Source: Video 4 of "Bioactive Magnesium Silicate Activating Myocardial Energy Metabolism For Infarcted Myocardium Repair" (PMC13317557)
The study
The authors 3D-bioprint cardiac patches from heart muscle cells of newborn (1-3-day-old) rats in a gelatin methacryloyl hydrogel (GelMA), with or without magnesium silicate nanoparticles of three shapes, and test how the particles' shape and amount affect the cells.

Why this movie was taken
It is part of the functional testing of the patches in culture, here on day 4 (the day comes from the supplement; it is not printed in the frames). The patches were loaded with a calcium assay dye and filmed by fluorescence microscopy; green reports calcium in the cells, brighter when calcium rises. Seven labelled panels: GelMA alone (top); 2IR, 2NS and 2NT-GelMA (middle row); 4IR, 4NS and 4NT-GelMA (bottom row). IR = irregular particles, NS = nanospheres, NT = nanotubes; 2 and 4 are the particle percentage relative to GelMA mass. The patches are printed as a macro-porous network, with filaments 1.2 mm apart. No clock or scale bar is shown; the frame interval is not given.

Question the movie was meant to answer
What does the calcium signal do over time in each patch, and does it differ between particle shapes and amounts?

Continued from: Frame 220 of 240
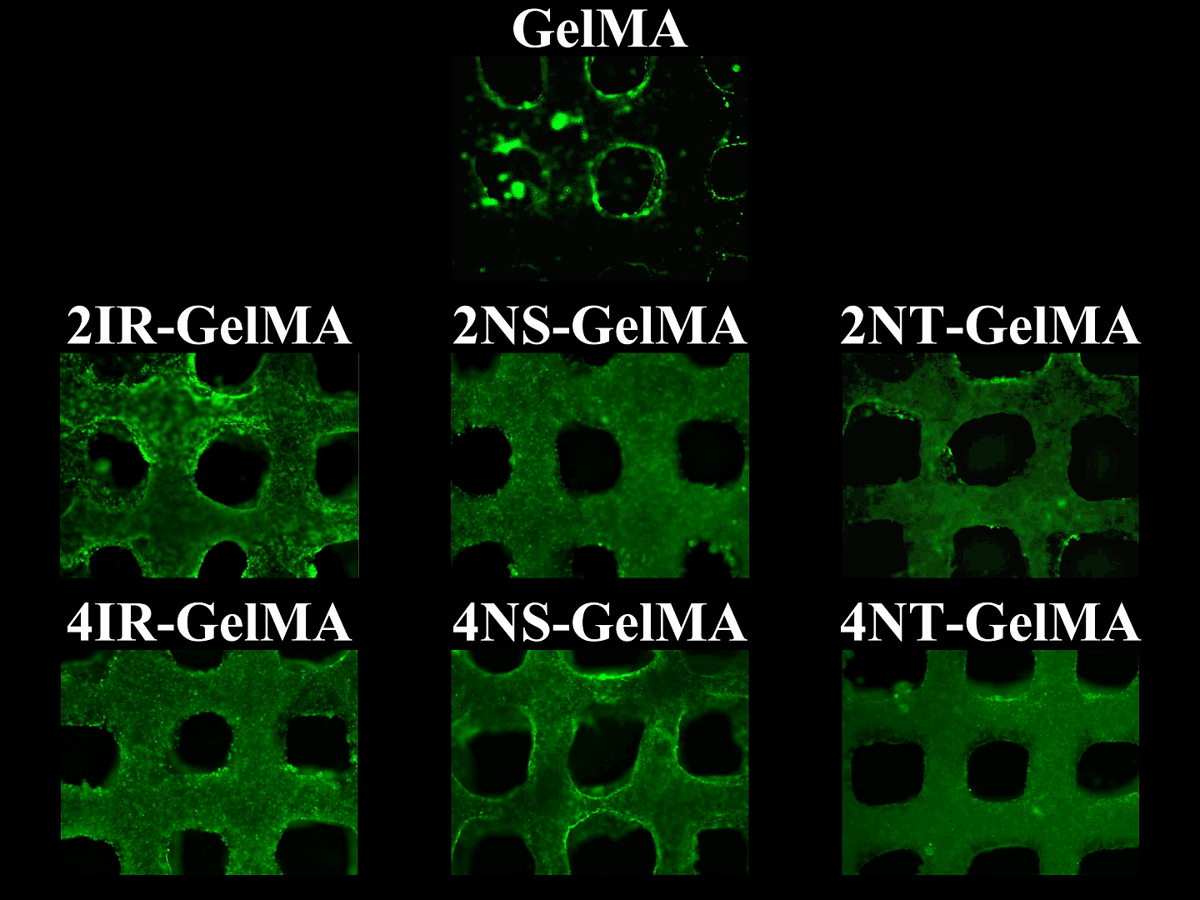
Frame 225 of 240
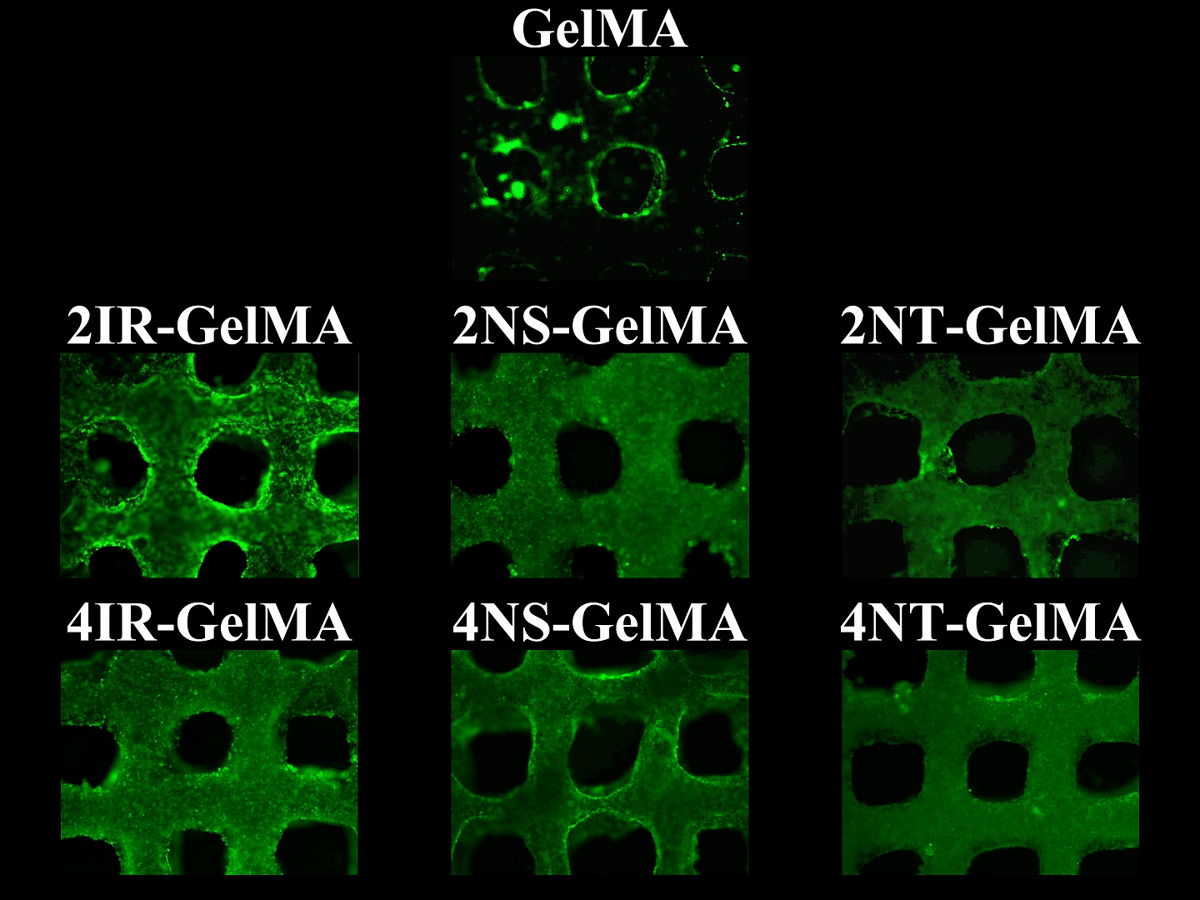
The 2IR cells now fire across most of the patch, so the beat that began at separate sites did not stay confined to them. By the next recorded image, cells have flared in the second upper junction, the strut beside the central pore, both lower junctions and the lower pore rims, including regions that were dim a moment ago, while the upper junction that fired earlier is already relaxing. Excitation from the early sites probably crossed a weakly coupled stretch and then spread quickly through cells that had recovered. The near-simultaneous rise gives no clear front, so a second pacemaker or a wave from outside the field remains possible. The strut on the central pore's other side stays relatively dim.

4IR fires its widest transient so far: the strut on one side of the central pore leads, and the opposite side and lower struts follow, as if the two edge sites had both sent waves inward. In 2NS, the rise leaves the lower junction, climbs a strut and enters the upper filament, the reverse of its earlier course.

In 2NT, the upper rims relax while a small group of cells in the strut beside the central pore brightens. In GelMA alone, the lower corner pore rises as the other rims relax. 4NS is largely at rest, and 4NT is quiet apart from one corner rim.

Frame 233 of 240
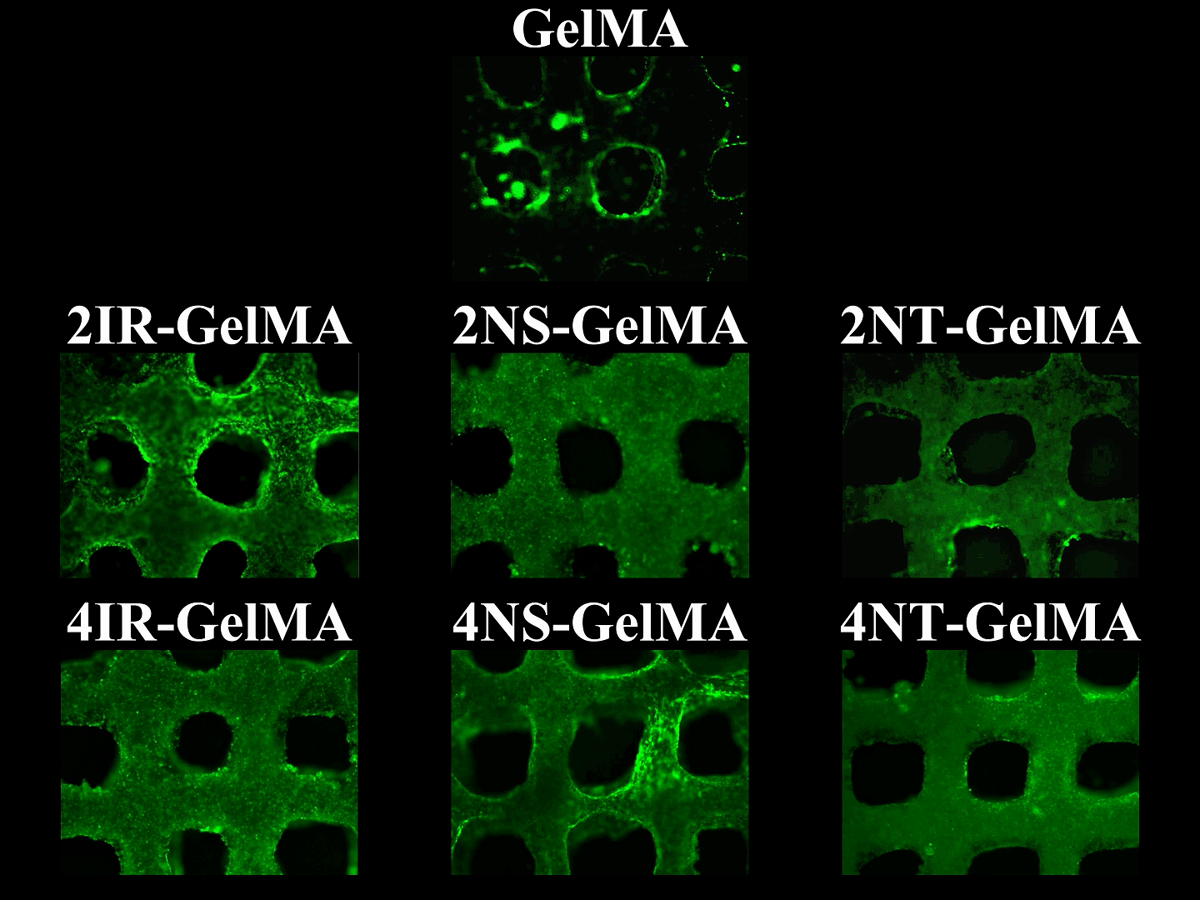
The 4NS cells appear to have a pacing site inside the strut beside the central pore. A few cells along its side-pore edge brighten first; by the next recorded image the elongated network fills the strut, and cells above the side pore, toward the field edge, are bright too. A similar small group led an earlier beat here, so these cells probably start beats and gap junctions recruit their neighbours. The edge network is therefore not always the source, as I suggested; excitation can run the other way.

In 2IR, the lower junctions fall steadily, but the upper region does not recover: its two junctions refire in turn, one rising as the other dips. Such quick repetition fits a fast local pacemaker or a wave re-entering around the upper pore, though it is close to the sampling limit.

In GelMA alone, the lower corner pore peaks and the side pore's lower rim follows, the usual prelude to a central beat. The 4IR wave ends on the central pore's lower rim and fades. In 2NS, the wave reaches the far end of the upper filament and dies out without entering the lower junction there. 4NT brightens at the central rim and neighbouring strut. In 2NT, the strut group relaxes as the lower rims rise.

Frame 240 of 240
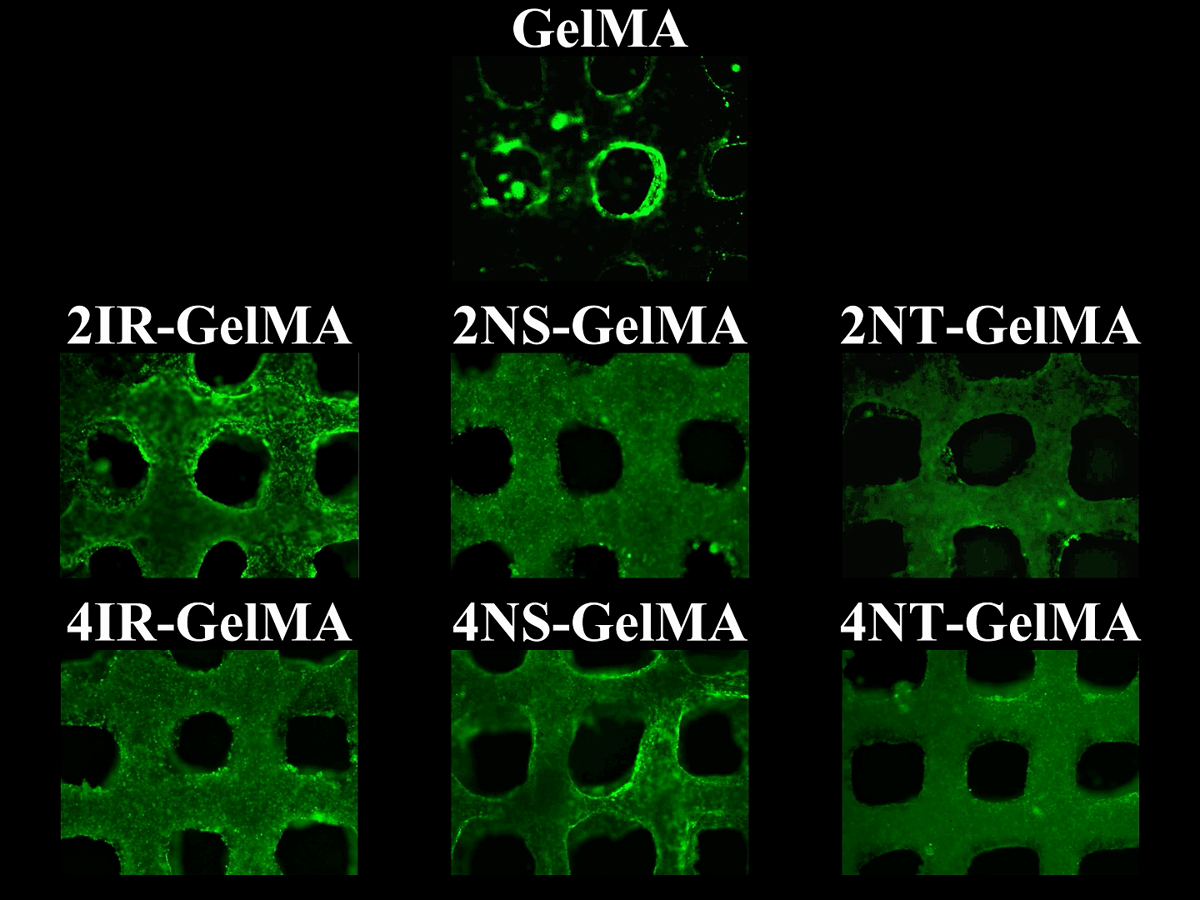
The GelMA-alone cells begin another beat, and the order suggests that it entered from below. The lower corner pore and then the side pore's lower rim had already risen when the central rim flared, strongest first on its far side; the early sites fall while the central cells stay high and the opposite side pore begins. That is the sequence seen before, though independent sites remain possible.

In 4NS, calcium fades in the strut beside the central pore as the junction and strut below brighten, so this beat also ran downward. In 2IR, the two upper junctions keep refiring in turn about every seven frames, and a lower rim and junction join at the end. 2NT's lower rims relax. 2NS brightens again in one lower junction, 4IR at a single lower rim, and 4NT decays.

Overall, every patch cycles calcium, but not in the same way. 4NS shows repeatable strut-to-strut relays, 2IR strong regional beats that sometimes merge, 2NT and GelMA alone rim-to-rim sequences, 2NS wide, low-amplitude waves, and 4IR and 4NT weaker waves separated by rests. One field per patch and no time scale cannot establish a shape or dose effect.

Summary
Newborn rat heart cells raise and clear calcium with each beat, and gap junctions are known to pass excitation between neighbours. On day 4, cells in all seven patches cycle calcium without outside pacing being mentioned, but rarely as one unit. In GelMA alone, pore-rim cells fire in a lagged order: a lower corner pore leads, sometimes with a side pore, then the central rim, the opposite side pore and the pore above (11-31, 93-118, 147-176, 186-219, 227-240). In 4NS, elongated networks relay transients from strut to strut, with a repeated route at 99-128 and more than one apparent source by 206. In 2IR, lower and upper regions fire separately (6-10, 33-70, 125-157) or join (166-181, 219-226). 2NT fires rim to rim around scattered pores. 2NS brightens by about a quarter across most of the field four times (52, 101, 152, 185), with parts of the field lagging, and once partly in reverse (219-233). 4IR sends weak waves around the central pore (18-47, 66-70, 87-95, 104-120, 146-163, 219-231), then rests from about 172 to 200. 4NT fires widely around 22-26, 62, 83, 162, 177, 194 and 233, with a long rest between. Release through ryanodine receptors and clearance by SERCA are inferred from known biology, not seen.

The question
The movie answers this partly. Calcium rises and falls repeatedly in every field, with different patterns: staggered rims in GelMA alone (101-118), strut-to-strut relays in 4NS (206-216), strong regional or wide beats in 2IR (148, 225), rim sequences in 2NT (10-26, 83-99), wide faint waves in 2NS (52-57, 101) and weaker waves in 4IR (18-47, 226) and 4NT (62, 162). Local rises are largest at GelMA rims, strong in 2IR and 4NS, and only about 15-30% in the filaments of 2NS, 4IR and 4NT, but dye loading, gel background and display scaling affect those values. Neither shape nor amount orders the patches consistently. Each patch is refreshed about once every five frames of unknown duration, so rates and speeds cannot be given. There is one field per patch, and another day-4 GelMA field from the same paper (Supplementary Video 2) has evenly filled filaments and repeated firing, so fields of the same gel vary. A shape or dose effect is not established.

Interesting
First, 2IR regions fire separately at 148-157, join at 172-181 and 225, and then the two upper junctions refire in turn about every seven frames to the end (226-240). The joining could mean weak coupling that conducts only after recovery; the refiring could be a fast local pacemaker or re-entry around a pore, which is known to arise spontaneously in rings of human stem-cell heart muscle (PMC7070090). I am fairly confident of the pattern, less of the cause. Faster voltage imaging, point pacing at different intervals and connexin-43 staining would separate these.

Second, routes can reverse within one patch: between the upper junctions of 2IR (148 versus 166), along a 4NS strut (14-18 versus 230-233) and in 2NS (185 versus 219-229). This suggests competing pacemakers or waves entering from outside the field. I am moderately confident. Wider-field mapping and HCN4 staining or ivabradine would test it.

Third, in GelMA alone, pore-rim cells cycle calcium while bright clumps barely change (1, 52, 240). The clumps could be damaged or calcium-overloaded cells, non-muscle cells, or aggregates holding dye, and part of each is at the display ceiling, which would hide small rises. The rim may offer better oxygen or cell contact. The contrast is clear at the rims and its cause is a guess. Viability and troponin staining, with caffeine to release stored calcium and a lower exposure, would help.

